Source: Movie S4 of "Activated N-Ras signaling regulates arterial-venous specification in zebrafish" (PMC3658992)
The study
The authors express a constitutively active human N-Ras (G12D, called hNRASD12) in zebrafish embryos, in cells where the lmo2 promoter is active (blood and endothelial precursors and their descendants), and examine blood formation and vessel development.

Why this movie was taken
It is part of the check of the circulatory system in living embryos. It shows the head of one double transgenic embryo, β-actin:LDL-hNRASD12;lmo2:Cre, at 28 hours post fertilization (hpf). In this design Cre, made under the lmo2 promoter, switches on hNRASD12. Companion movies show the trunk of an hNRASD12 embryo and the head and trunk of control embryos carrying the transgene without Cre. This is a single panel in greyscale transmitted light; no fluorescent marker is displayed, so grey levels do not report a molecule. There are 50 frames; no clock or scale bar is visible in the supplied frames, and frame interval, playback speed and scale are not stated.

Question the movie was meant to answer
What is the state of blood circulation in the head and heart region of an embryo expressing hNRASD12 at 28 hpf?

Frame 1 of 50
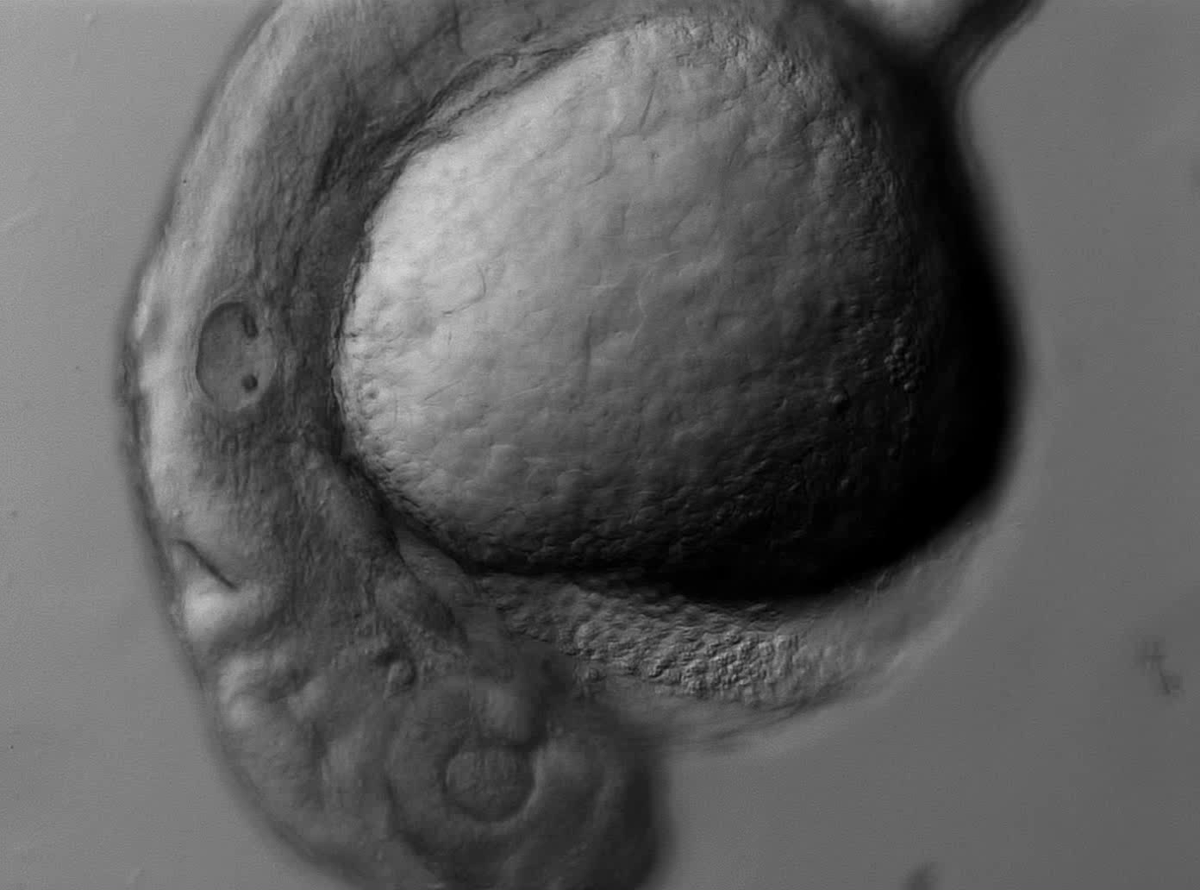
This embryo is at the stage when the zebrafish circulation normally starts up. From about 24 hpf the linear heart tube beats, and primitive red cells, formed mainly in the trunk's intermediate cell mass, are pumped out through the aortic arches and aorta, return by the cardinal veins, spread across the yolk in the broad common cardinal veins and re-enter the heart at its venous end. Blood and endothelium both arise from lmo2-expressing precursors, so Cre here should switch on N-Ras G12D in both. This mutant stays GTP-bound and keeps growth and survival pathways such as MAPK and PI3K active. The movie asks whether blood still moves through such a system.

Gross head patterning has proceeded: the eye has a lens, the ear vesicle holds two otoliths, and the brain is folded at the midbrain–hindbrain region. A dense, pebbled bank lies between the yolk and the thin outer membrane, just behind the eye. It is probably the hatching gland, whose granule-filled cells sit on the pericardial surface of the yolk (PMC5412296), because its texture is finer and rougher than smooth round blood cells. Blood pooled near the venous inflow remains an alternative, since there is no marker. A single frame cannot show flow or a heartbeat; later frames must decide.

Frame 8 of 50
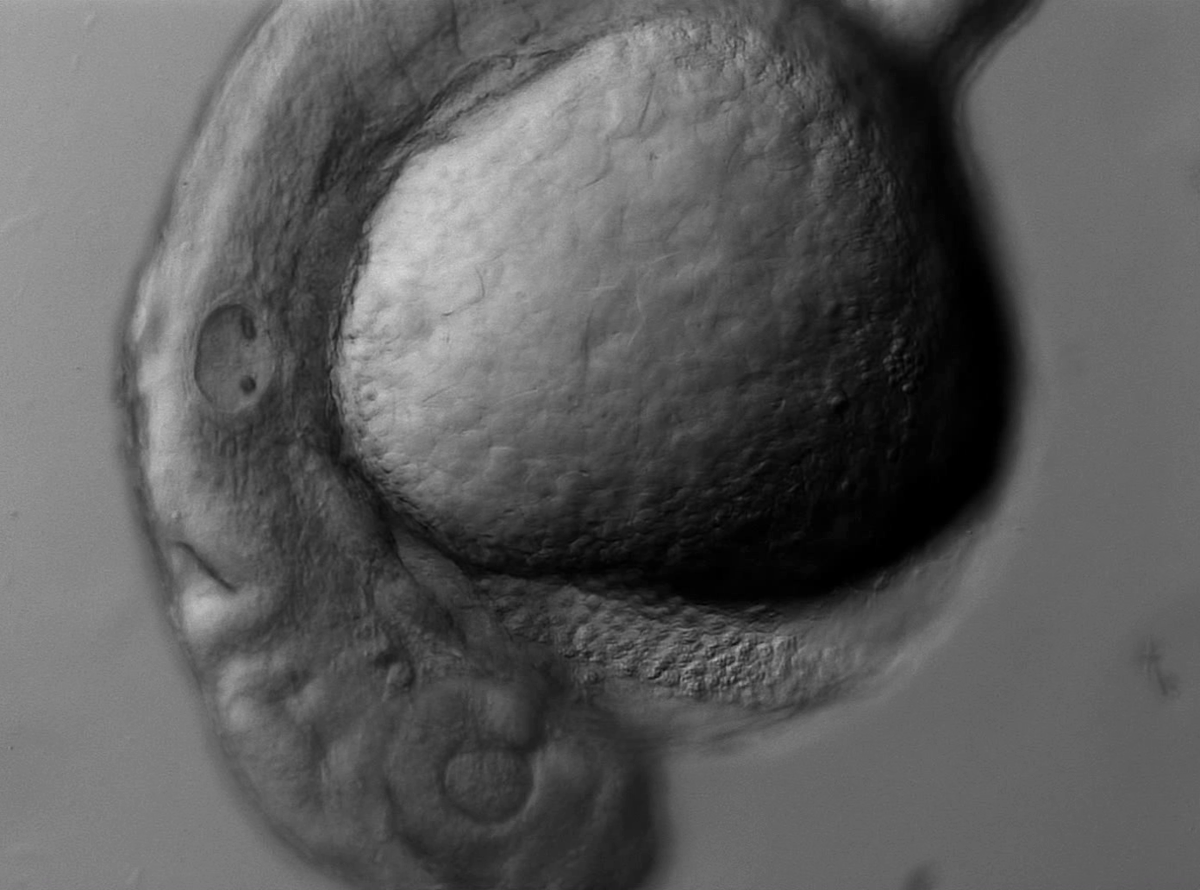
The pebbled cells in front of the yolk hold their places. Individual bumps keep the same neighbours across these frames, with no stream of cells passing among them or crossing the visible yolk surface toward the heart. Free primitive red cells in a working inflow would normally reshuffle between frames, though the unknown frame interval limits this test.

This stability fits the hatching gland, which later releases enzymes that soften the chorion. Stalled blood remains possible, so these cells alone cannot prove stasis.

The narrow wedge between eye and yolk, where the heart tube should lie, does move on its own. Its outline and shading change abruptly between frames 3 and 4, then drift steadily through frame 8, while head and yolk show only a slow shift of the whole embryo. This is probably part of a heartbeat, but one change is not yet a rhythm. So far, then, the heart may be working while no circulating cells are evident, which would point toward blocked vessels or too few blood cells.

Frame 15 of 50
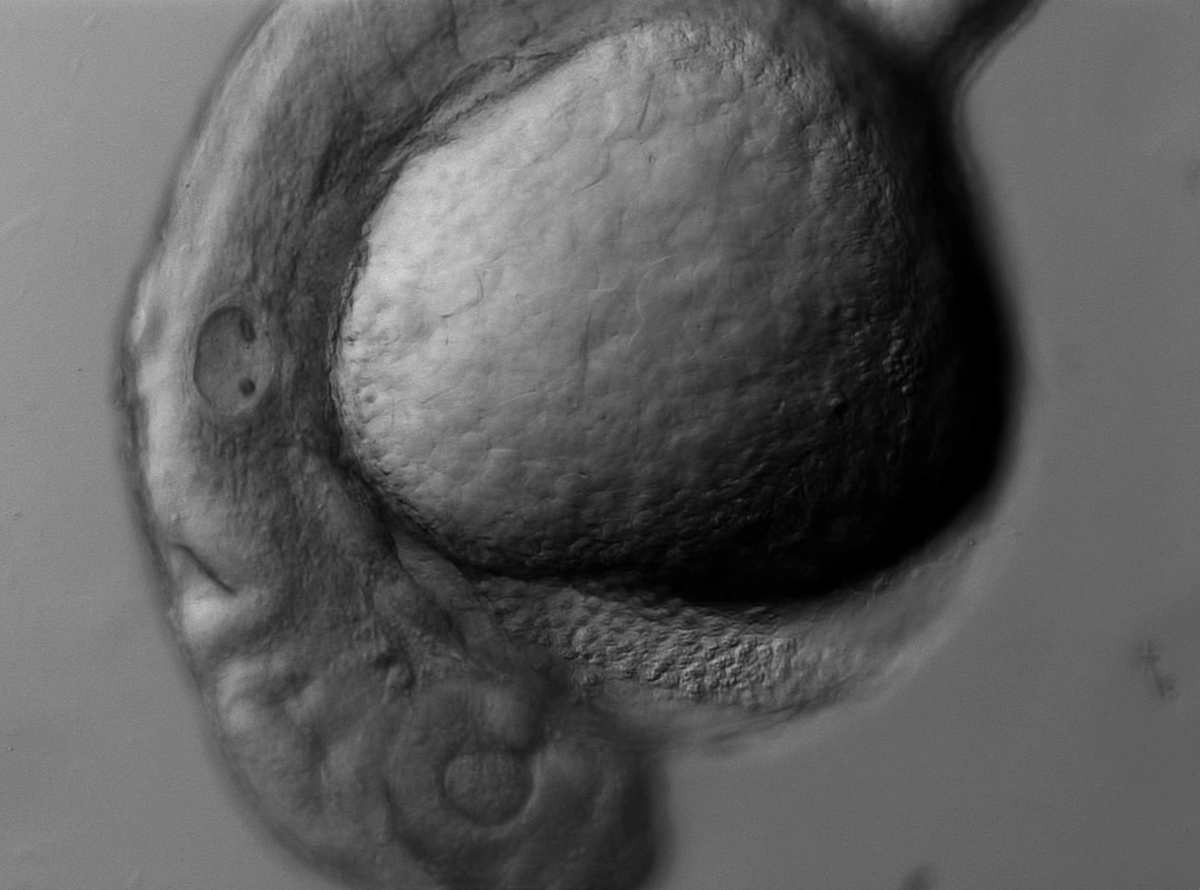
The heart is beating, yet the embryo still shows no circulating blood cells. The tissue in the wedge between eye and yolk snaps into a new shape at frames 9–10, returns by frames 11–12, drifts again, and has begun the next change by frame 15. Head and yolk do not share this motion, so it is a local contraction. Zebrafish hearts normally start beating after about 22 hpf (PMC7005164), so contraction itself has begun on time in this embryo.

The yolk surface, where returning blood should spread on its way to the heart, keeps the same creases and bumps. The pebbled cells ahead of it also keep their neighbours, apart from slight jostling at the end lying over the moving heart, which fits an anchored tissue such as hatching gland better than free blood cells.

A beating heart without visible flow makes sense for this genotype. Cardiomyocytes arise largely outside the lmo2 lineage, whereas endocardium, vessels and blood are expected targets of N-Ras G12D, so the muscle could contract while lacking connected vessels or blood cells to move.

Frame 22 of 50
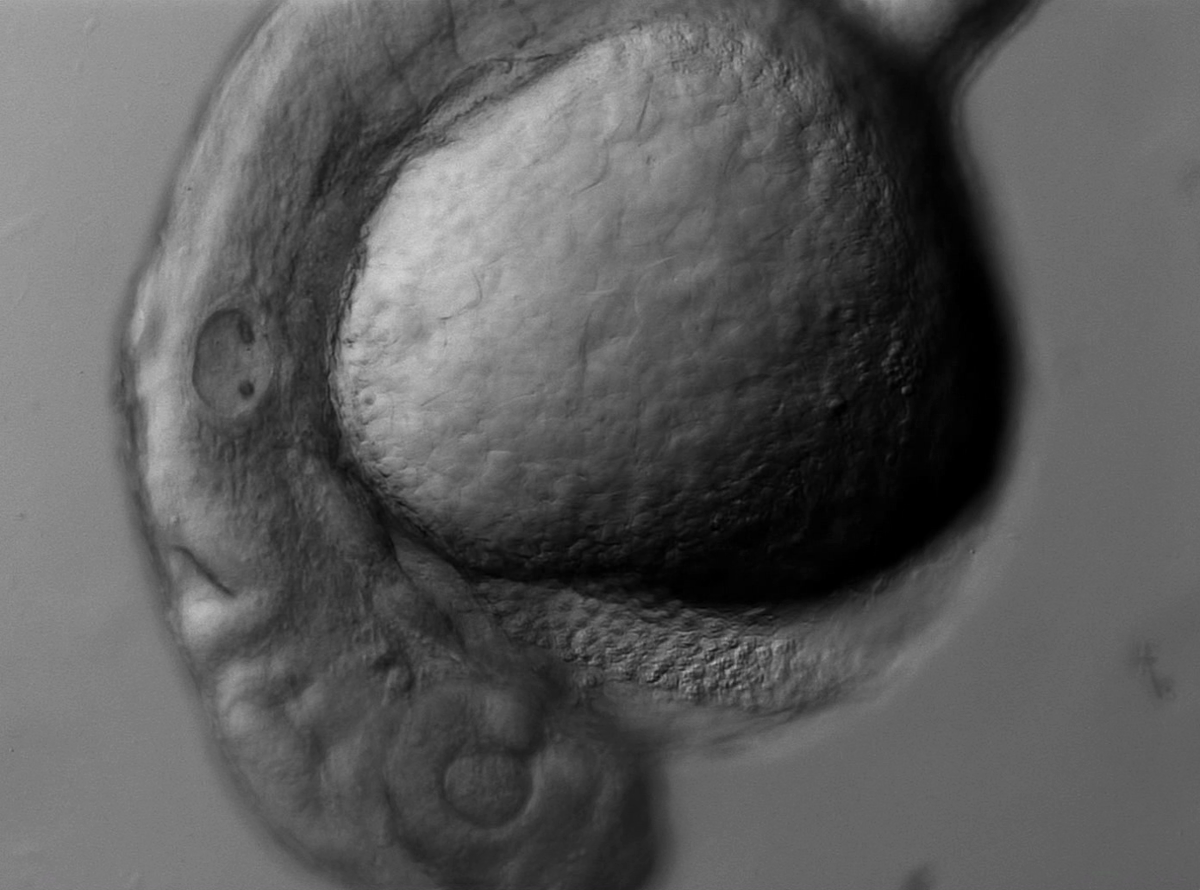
The heart beats again, but the embryo still moves no visible blood cells through the head or over the yolk. The contraction in the wedge between eye and yolk peaks at about frame 17, eight frames after the previous one, and has relaxed by frame 19. Beside the ear, where the early head veins should run, no cells pass between frames. The pebbled bank ahead of the yolk also keeps its arrangement, so it still behaves like anchored tissue, probably hatching gland.

The recurrence after a similar interval is what a pacemaker-driven heart would give, and drift or focus change would not. Whether each beat expels anything is unknown: clear plasma could move unseen, because this contrast mainly reveals flow through the cells it carries.

Meanwhile the brain, eye and ear stay translucent and well defined, with no spreading opacity that would suggest widespread tissue death. Zebrafish embryos can survive several days without circulation (PMC7554775), their small size allowing oxygen to reach tissues by diffusion, so a circulatory defect could exist without the head visibly failing yet.

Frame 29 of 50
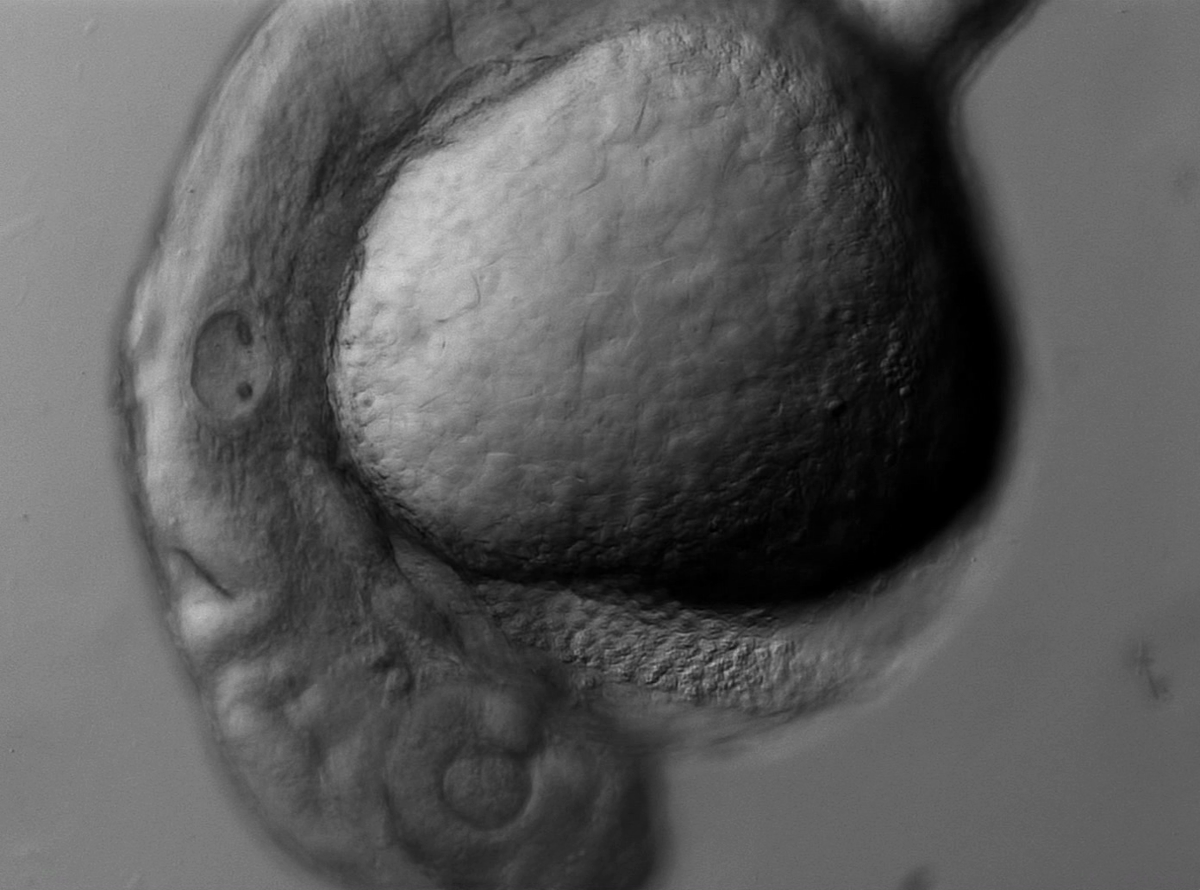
The heart contracts once more, at frames 24–25, and relaxes by frame 26, keeping its regular rhythm. Still no blood cells cross the yolk or pass beside the ear, so the beating heart is not driving visible cells.

A few small rounded bodies at the yolk margin facing the ear keep their positions through this beat, so they are not being carried by flow. They could be cells lodged on the yolk, but yolk granules or surface skin cells would look just as still.

The control head movie shows that this kind of imaging can reveal flow: blood cells there stream over the yolk, past the ear and into the heart, and change places between neighbouring frames. The absence here is therefore unlikely to be a limit of the contrast. If N-Ras G12D is the cause, primitive blood cells may be too few or held back in the trunk, or the vessels may not have formed a continuous path; the trunk movie could help separate these.

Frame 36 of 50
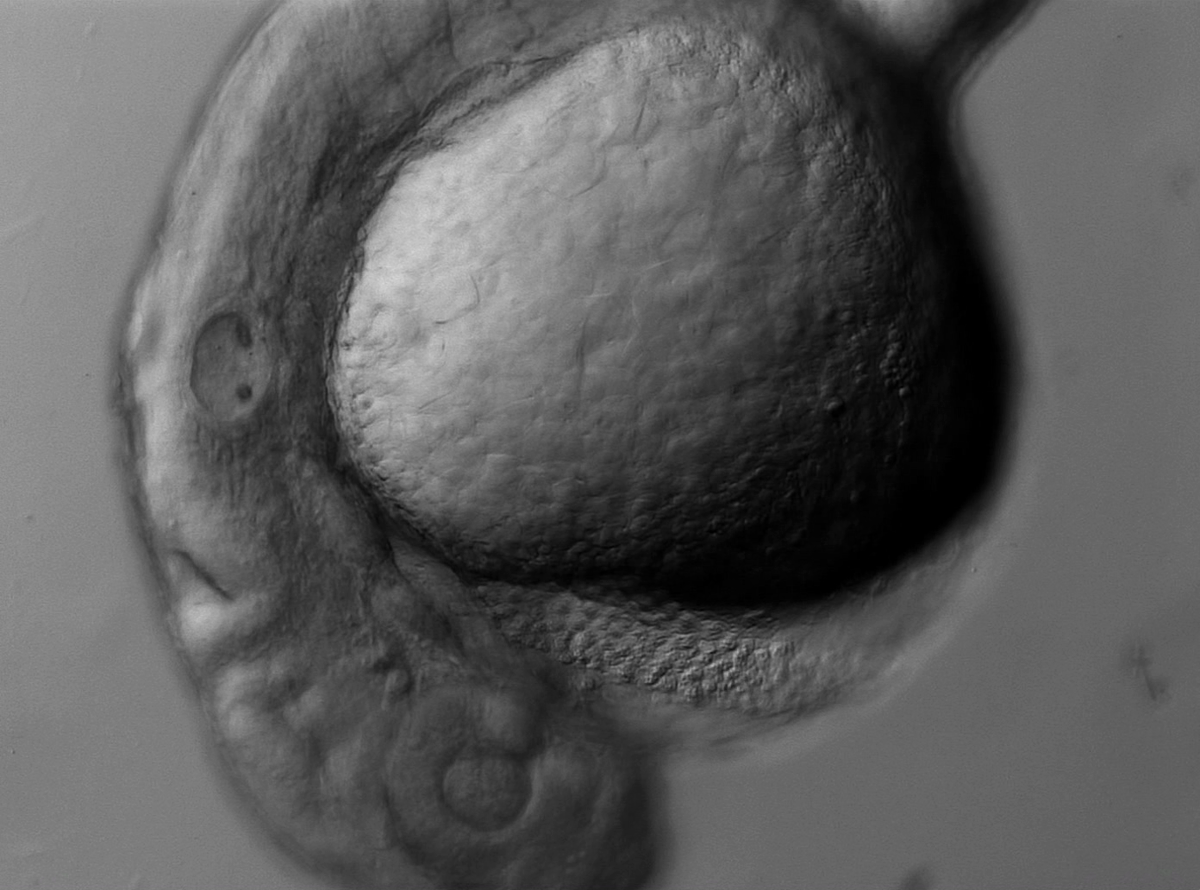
The heart keeps beating while the circulation stays empty of visible cells. The wedge between head and yolk contracts at frames 31–32 and relaxes by frames 33–34, following the previous beats at a nearly constant interval of seven to eight frames. No blood cells cross the yolk or pass beside the ear, and the pebbled bank keeps its neighbours. Such regularity shows that the pacemaker and heart muscle work together, so a silent heart is not the reason for the missing cells; a weak stroke could still contribute, because the volume each beat moves cannot be read here.

The head and trunk make no twitch. Spontaneous coiling is already waning by this age in wild-type embryos, and this one may have been anaesthetised for imaging, which the background does not state. Tricaine can lower heart rate and contractility (PMC7005164), but an anaesthetised heart that still beats would still stir free blood cells if they were in its path. A shortage of circulating cells or an incomplete vessel path is therefore the stronger explanation.

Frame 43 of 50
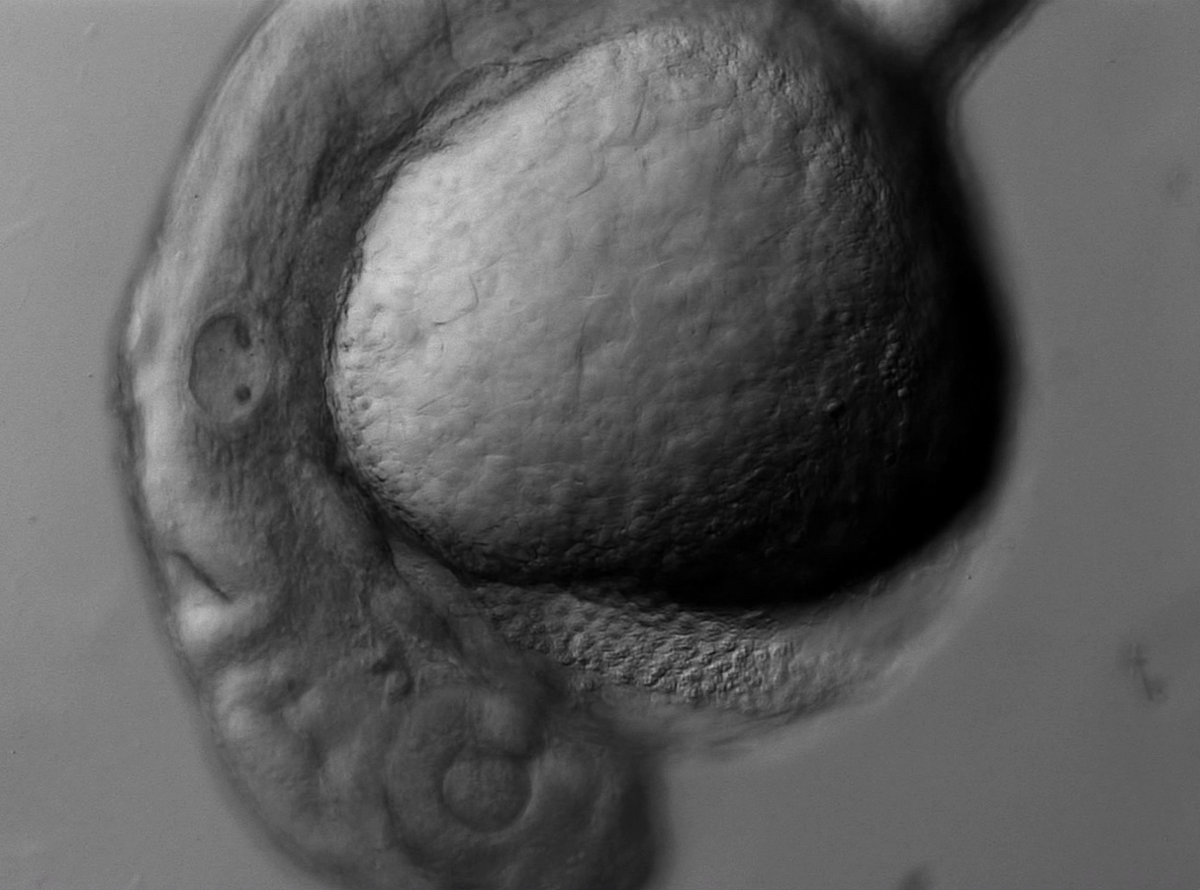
The heart beats at frames 39–40 and relaxes by frame 41, but the embryo still carries no visible blood cells through the head or over the yolk. The small bodies at the yolk margin facing the ear stay put, and the pebbled bank keeps its pattern, so neither is being carried by flow. The heart's motion stays local: it stirs the tissue of the wedge and the adjoining end of the bank, then fades along the yolk margin.

The ear, otoliths and brain folds remain sharply defined, so poor focus across the whole head is unlikely to explain the absence of passing cells, although deeper vessels could still be missed. With the heart contracting, two sites could best produce this state: lmo2-lineage blood precursors with active N-Ras may yield too few free red cells, or endothelial cells may fail to form open, connected tubes. In other zebrafish work, activated BRAF in endothelium, one step downstream of Ras, disordered vessels and severely impeded blood flow (PMC5873857), which makes the second route plausible, but this movie cannot separate them.

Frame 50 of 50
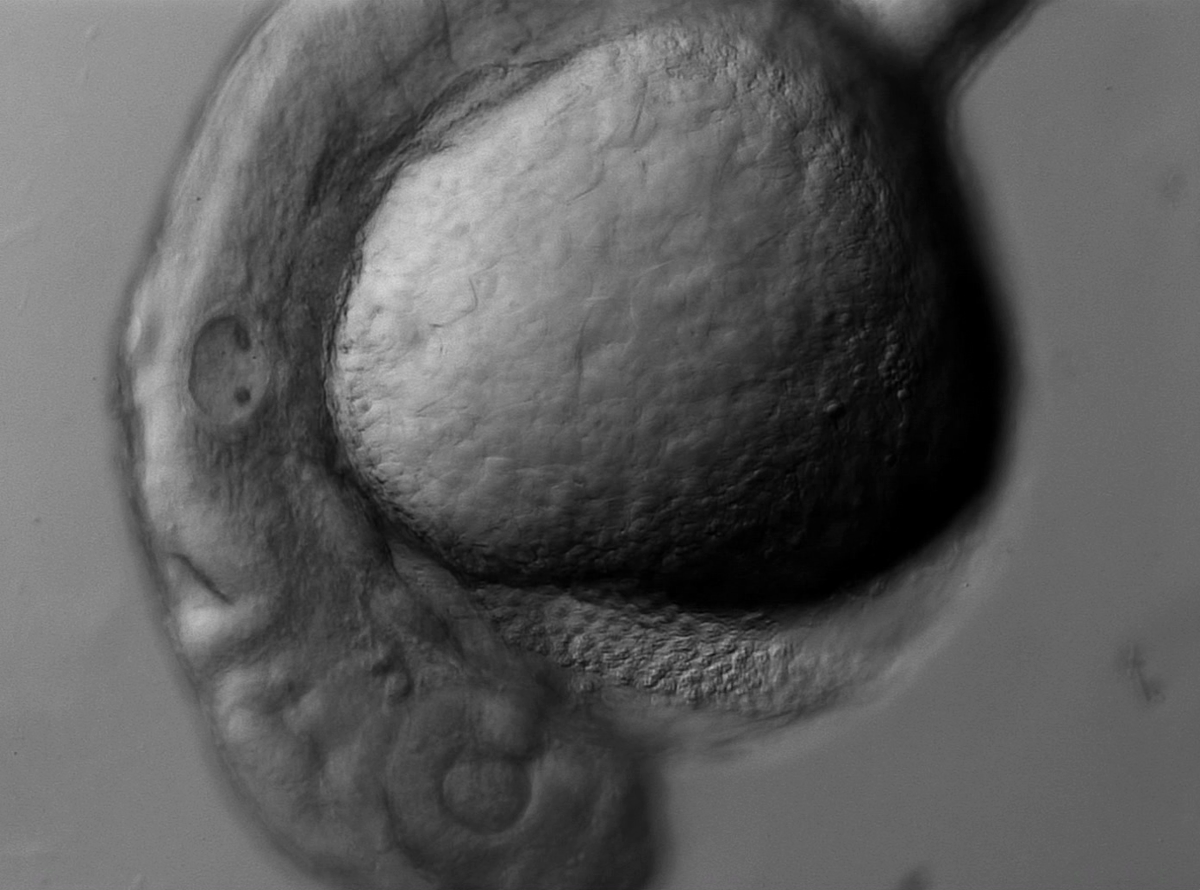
The embryo ends the movie with a beating heart and no blood cells visibly circulating through the head or across the yolk. The last contraction falls at frames 46–47 and is relaxing by frames 48–49, the sixth in a regular series spaced about 7.6 frames apart. The small bodies at the yolk margin facing the ear and the pebbled, probable hatching-gland cells stay anchored.

The regular beat argues against a stopped heart as the cause, though weak output is not excluded. No pool of free cells builds up on the visible yolk surface where blood would approach the heart. This tentatively favours cells being scarce or held back in the trunk over blood reaching the heart and stalling there, although pools on the hidden side could be missed.

The movie therefore supports a contracting heart without visible blood-cell flow in the head of this embryo at 28 hpf. The control head movie shows brisk cell flow, which is consistent with an effect of N-Ras G12D, but one embryo of each kind cannot establish it. Locating the fault needs the trunk, plus blood and vessel markers.

